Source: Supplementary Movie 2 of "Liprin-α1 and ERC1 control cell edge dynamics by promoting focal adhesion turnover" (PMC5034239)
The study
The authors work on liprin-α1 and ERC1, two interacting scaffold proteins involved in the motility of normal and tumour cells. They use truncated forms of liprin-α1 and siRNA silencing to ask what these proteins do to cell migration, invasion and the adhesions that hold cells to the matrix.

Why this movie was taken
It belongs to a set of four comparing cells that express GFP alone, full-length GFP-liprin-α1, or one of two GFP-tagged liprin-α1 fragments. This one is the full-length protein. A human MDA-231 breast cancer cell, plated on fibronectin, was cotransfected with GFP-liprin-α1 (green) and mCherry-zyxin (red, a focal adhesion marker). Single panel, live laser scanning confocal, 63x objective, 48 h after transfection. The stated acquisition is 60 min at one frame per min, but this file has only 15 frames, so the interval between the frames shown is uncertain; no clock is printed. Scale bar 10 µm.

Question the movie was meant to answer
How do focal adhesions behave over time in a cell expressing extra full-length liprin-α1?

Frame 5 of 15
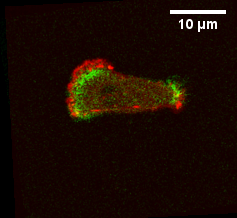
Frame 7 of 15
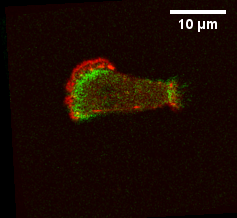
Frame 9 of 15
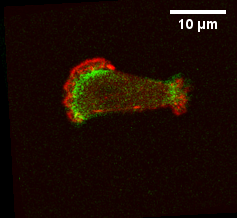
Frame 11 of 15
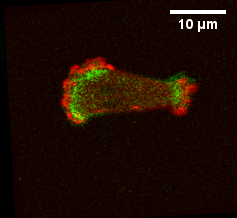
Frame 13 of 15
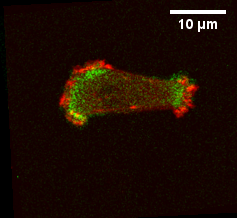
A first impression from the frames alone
Zyxin seesaws between the two ends, against a simple tug-of-war load reading. Seen: while the narrow end is nearly emptied of zyxin (frames 5-7), the broad end builds its fullest pattern, two concentric rows (frames 5-9), and the mid-flank streak stays bright. As the narrow end rebuilds dense zyxin (frames 10-15), the broad end's outer row breaks up. Established: traction forces on an adherent cell must balance, and zyxin leaves adhesions when tension is lost. If zyxin mainly reported end-to-end pull, loss at one end should unload the other. Inference: the broad end may carry locally balanced forces (rim against inner row, or across its width), the flanks may take over the load, or the ends may share a limited pool of zyxin or protrusion machinery. This also weakens the idea in my summary that tension along the cell sustains the surviving streak.

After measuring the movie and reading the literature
Cell ends do not seesaw as a whole
In one crawling cancer cell the adhesion protein zyxin drains from the narrow end and returns, but the broad end as a whole does not do the reverse: one arc of its edge swells and shrinks partly out of step, and one cell with one cycle cannot show whether the two ends are linked.

What cannot be settled comes first: this is one cell with one emptying and refilling, no force map and no second adhesion marker. Whether the ends are linked, and by what, is untested.

The events the reader saw are real. The narrow end retracts and loses nearly all its bright zyxin by frame 6, then re-spreads and refills. The upper arc of the broad rim carries two zyxin rows at about frames 5 to 11 and one later. The mid-flank streak stays bright.

The seesaw fails as stated. Whole ends are not significantly anticorrelated (r +0.33 to -0.46, p at least 0.58). Only the upper arc runs opposite to the narrow end. One segmentation gives r=-0.90 (nominal p=0.036, best of 15 comparisons); others give -0.35 to -0.78. Smooth unrelated series often reach such values. From frame 6 to 11 the arc stays high while the narrow end rebuilds, and the lower lobe of the broad end simply grows.

The sister movies are mixed. At fixed thresholds two of three show no opposite phase (liprin-N and liprin-ΔN, r=+0.87 and +0.41). The GFP control shows a possible one: a lower protrusion empties while two upper ones swell and shrink, detrended r about -0.8, p about 0.2.

The reader's second step, that loss at one end leaves the other loaded, is not supported either. The inner zyxin row of the arc dims by about 20% as the narrow end empties and then brightens. That is the direction a tug-of-war predicts, but it varies with angle and is not significant (p=0.55). So the movie neither refutes nor shows a tug-of-war. A shared pool or flank takeover finds little support: both ends are full together at the end, and the streaks do not brighten.

The plainest account, which I hold at about 55%, is that each end runs an ordinary local cycle. At the arc the edge moves out and falls back over a roughly fixed inner row, although how far depends on how the frames are aligned. Narrow-end zyxin tracks its own footprint. Such protrusion and adhesion cycles are known (PMC2535565). Long-range coupling of ends is also known (PMC7380942, PMC13279283) and stays possible. Arc growth and narrow-end loss are both under way by frame 1-2, so their order does not help. The source paper measures adhesion turnover (Fig 4, Fig S7) and, in the parts read, does not discuss the ends' coupling.

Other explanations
1. Long-range coupling of protrusion at one end with retraction at the other, about 20%. For: arc expands while the narrow end shrinks; possible opposite phase in 1 of 3 other movies (S1). Against: arc stays high in f7-11 while the narrow end rebuilds; lower lobe never reverses; S3 and S4 do not show it.
2. End-to-end tug-of-war with zyxin reporting load, about 15%. For: inner-row dimming and recovery with the narrow end, possible retraction fibres still pulling. Against: not significant, angle-dependent, and brightness could change with adhesion age or focus; flank streaks do not follow.
3. Shared limited zyxin or protrusion pool, about 5%. Against: both ends are near their haze-normalised maximum at f15 (843 and 594); haze changes little when the narrow end empties (39 at f1, 40 at f7; 38 and 42 by area mean); total detected zyxin is not conserved. A confocal slice cannot count the pool exactly.
4. Load taken over by flanks or balanced within the broad end, about 5%. Against: the mid streak does not brighten (150 > 138, f1-7), a second streak fades 165 > 93, and the inner row dims rather than holding. Untestable without traction.
5. Registration, focus or gain alone: does not explain opposite local changes in the same frames; they survive stage correction. It does affect edge amplitudes.

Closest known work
Nearest: PMC2535565 (opened at passages): edges advance by cycles of lamellipodium protrusion, new adhesions in it, and lamellum advance; new adhesions appear in advance and in temporary retraction. Same: an adhesion row near the edge ahead of an older row. Differs: paxillin and actin flow in spreading cells. Left as new: only that a zyxin-marked MDA-231 cell shows a similar cycle at two ends, once.
PMC7380942 (opened at passages): MDA-MB-231, Rho/Rac oscillations at the front and waves reaching the rear. Differs: GTPases, no zyxin.
PMC13279283 (opened at passages): Rac and Rho programmes at opposite ends activate each other at a distance. Same: could pair protrusion with retraction. Differs: optogenetics, mainly neutrophil-like cells.
PMC8112686 (opened at passages): zyxin residence time rises with local traction. Differs: residence time, not brightness at opposite ends.
PMC3767655 (abstract only): zyxin leaves adhesions in 7-8 min after ROCK inhibition.
PMC4167701 (abstract only): local lamellipodium cycles promote adhesion maturation.

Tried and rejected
My first draft claimed that broad-end zyxin brightness is unchanged and that 0 of 3 movies show a seesaw; a fixed-band inner-row measure and fixed thresholds did not bear out either, and both are withdrawn. I also withdraw that the arc expands before narrow-end loss: both start by f1-2. Lagged correlations reach |r| 0.8-0.95 with either sign, from 9-14 smooth points, and are not trusted. Edge speed vs zyxin change: 0.15 broad, 0.62 narrow. A travelling wave around the rim is blurred by stage correction, not claimed. The first streak box missed the streak (replaced). Debris as fiducial found only from f8. Detrended smooth unrelated series exceed |r|=0.8 in 19% of draws. S5-S7 not opened (COS7 cells, other questions).

